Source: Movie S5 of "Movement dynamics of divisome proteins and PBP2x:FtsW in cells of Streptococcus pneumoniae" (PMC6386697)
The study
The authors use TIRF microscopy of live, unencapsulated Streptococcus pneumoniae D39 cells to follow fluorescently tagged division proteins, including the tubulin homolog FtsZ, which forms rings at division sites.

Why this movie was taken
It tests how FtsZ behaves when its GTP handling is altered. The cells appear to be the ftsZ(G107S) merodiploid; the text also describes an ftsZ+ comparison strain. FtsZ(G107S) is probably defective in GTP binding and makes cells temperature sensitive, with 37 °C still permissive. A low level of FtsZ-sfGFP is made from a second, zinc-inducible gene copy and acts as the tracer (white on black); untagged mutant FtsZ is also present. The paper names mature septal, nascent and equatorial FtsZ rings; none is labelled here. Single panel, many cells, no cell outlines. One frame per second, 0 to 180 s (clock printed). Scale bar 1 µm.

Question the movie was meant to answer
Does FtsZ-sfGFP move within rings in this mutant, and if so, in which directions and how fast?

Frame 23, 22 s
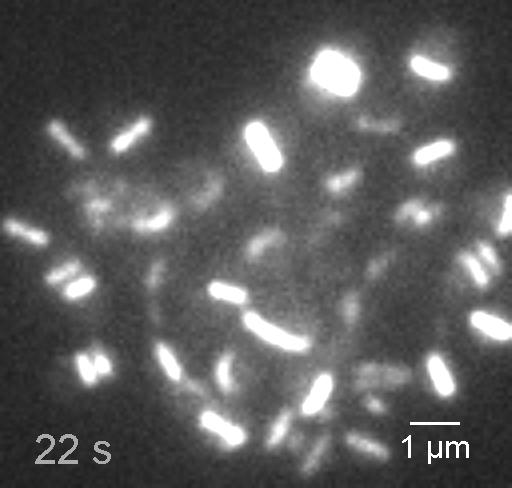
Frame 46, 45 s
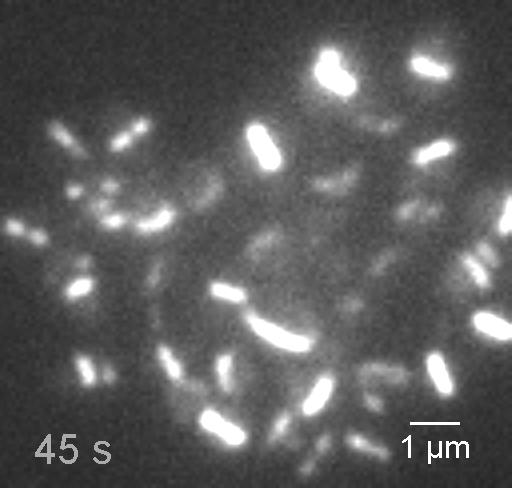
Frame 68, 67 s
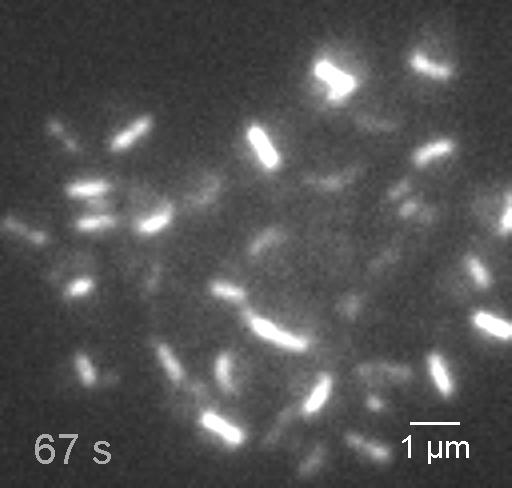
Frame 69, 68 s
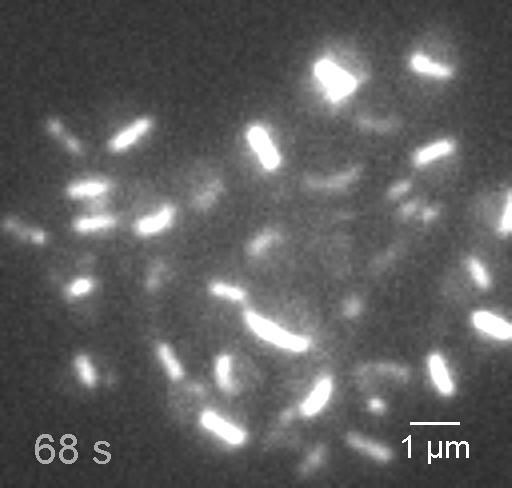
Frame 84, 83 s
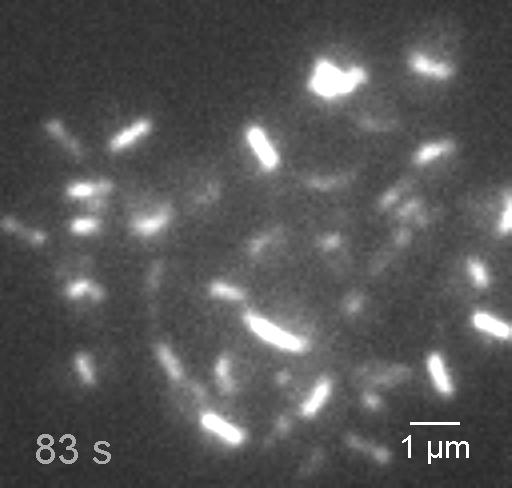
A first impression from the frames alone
Runs restart too soon for one filament orbiting the cell. Frames and notes: in the right-hand cluster new patches start near the same side at about 3 s, 84 s and roughly 148 s, so restarts are about 65-80 s apart. In the lowest left pair the return takes about 135 s or more. Inference: a ring about 0.8 µm across is about 2.5 µm around, so one filament at the measured 14 nm/s needs about 180 s per circuit. The left recurrence could nearly be one returning filament, but the right cluster needs several filaments or a repeatedly used nucleation site. A fixed entry side with fixed polarity could mean that assembly starts at a preferred place on the ring.

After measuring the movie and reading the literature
New FtsZ patches return before one full lap
In pneumococci with a slowed division protein FtsZ, one ring out of four with a same-direction return shows a patch coming back clearly too soon to be one filament lapping the cell at its own speed; the authors already made this argument for normal cells, and a fixed starting place is not shown.

The whole ring of the mutant was not imaged, so whether a returning FtsZ patch is the same filament cannot be seen directly; only timing and speed can be compared. On that test, 1 of 4 rings with a same-direction return clearly fails to fit one lapping filament. The other three do not decide it.

FtsZ filaments treadmill round the pneumococcal division ring, and TIRF lights only the arc near the coverslip. In the right-hand cluster, two runs go the same way along one plane at 16.7 and 17.0 nm/s, from about 3 s and 78 s. The event near 150 s appears mid-arc and stays put (-2.4 nm/s), so the first reader's second interval falls away. A weaker patch also moves backwards there. First sightings are 75 s apart, but matched at mid-arc the interval is 93 s. A 2.5 µm lap at 17 nm/s needs about 147 s; one filament would have to cover the hidden side at about 40 nm/s. A different filament is therefore likely for this ring, by inference.

The lowest left pair does return after about 133 s, at the same end and in the same direction. Its 139 s mid-arc interval needs 18 nm/s, close to what is measured, so a lap is not excluded; nor is it at 108 s in the left-stack ring or at >=110 s at the right edge. The right-edge group holds three parallel rings that must not be pooled.

A preferred starting place is untested. Anything arriving from the unlit side must enter at an edge, and run 1 may have started before the movie. The mid-arc third event and the backward patch speak against a strict site.

In wild-type Movie S1 the same detector finds returns of 22-33 s in 3 of 7 planes, against a 77 s lap; 7 of its 10 gaps were longer, and it misses visible runs. Whole wild-type rings show bidirectional tracks averaging 515 nm and 17 s, with tails to about 2 µm.

The source paper already has the argument: same-direction reappearance peaks at 32 s, cannot be circling of a 2,500 nm ring, and 'may be related to an average clocked initiation of new FtsZ filaments'. SI Fig. S15 shows a re-entering, same-direction pair in a G107S ring. Only the mutant's interval distribution is left, and four planes in 180 s cannot supply it. Long recordings of vertical mutant cells would.

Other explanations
1. One orbiting filament. Cluster: ~8%, needs ~40 nm/s on the hidden side against 17 seen. Not excluded by speed in the other three planes: lowest left pair 139 s needs 18 nm/s (12-15 measured for most fits, 7 for one); left-stack ring 108 s needs 23 (15.8 measured; its first run is at the movie start and poorly defined); right-edge plane >=110-115 s needs at most ~22 (12-16 measured). ~20% there.
2. Preferred nucleation site. For: same entry end and direction in the cluster runs, the lowest left pair and the right-edge plane. Against: the third cluster event appears mid-arc, and one patch moves backwards in the plane. My start positions (0.46, 0.18 µm) do not decide it: run 1 may have begun before the movie, as faint signal is present in the entry window at 0-5 s. Viewing geometry alone puts arrivals from the unlit side at an edge. ~10%.
3. Mixing of neighbouring planes. Real risk in the right-edge group; not for the cluster runs. ~5%.
4. Random initiation: fits. With two random starts in 180 s, 69% are <=80 s apart. Compatible with the best explanation.
5. Bleaching, drift, splicing: cannot darken and re-light one plane; drift <1 px. <2%.

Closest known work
Nearest: PMC6386697 (source; opened). Same measurement and same orbit-exclusion logic in wild type, plus a mutant kymograph with a re-entering run. Left as new: only the interval values in four mutant planes, too few to characterise.
PMC8079713 (B. subtilis, 2021; opened at passages): sparse nascent rings with treadmilling and immobile filaments, the latter like the static third event; different species.
PMC11473364 (2024 model; opened at passages): mortal filaments nucleating at a constant rate; not a restart-timing test.
PMC8687745 (S. pneumoniae EzrA/ZapA; opened at passages): treadmilling in nascent rings, no interval analysis in the passages found.
PMC6917738, PMC5979038 (abstracts only): in vitro ring order.

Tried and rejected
Three evenly spaced restarts: rejected, the third event is static.
A 75 s interval as the key number: replaced by 93 s, matched at mid-arc.
Varying start positions as disproof of a fixed site: withdrawn, run 1 may be cut off by the movie start.
Half-maximum leading edges in the cluster: rejected, held by a neighbouring patch.
First tracker limited to the plane: repeated without the limit, same result.
Run detector limits: it found no run in the right-edge plane, where two are visible, and too few in several wild-type planes, so its counts are minimum counts.
Two gaps of 60-85 s as a clock: not used, limits chosen after seeing the data.

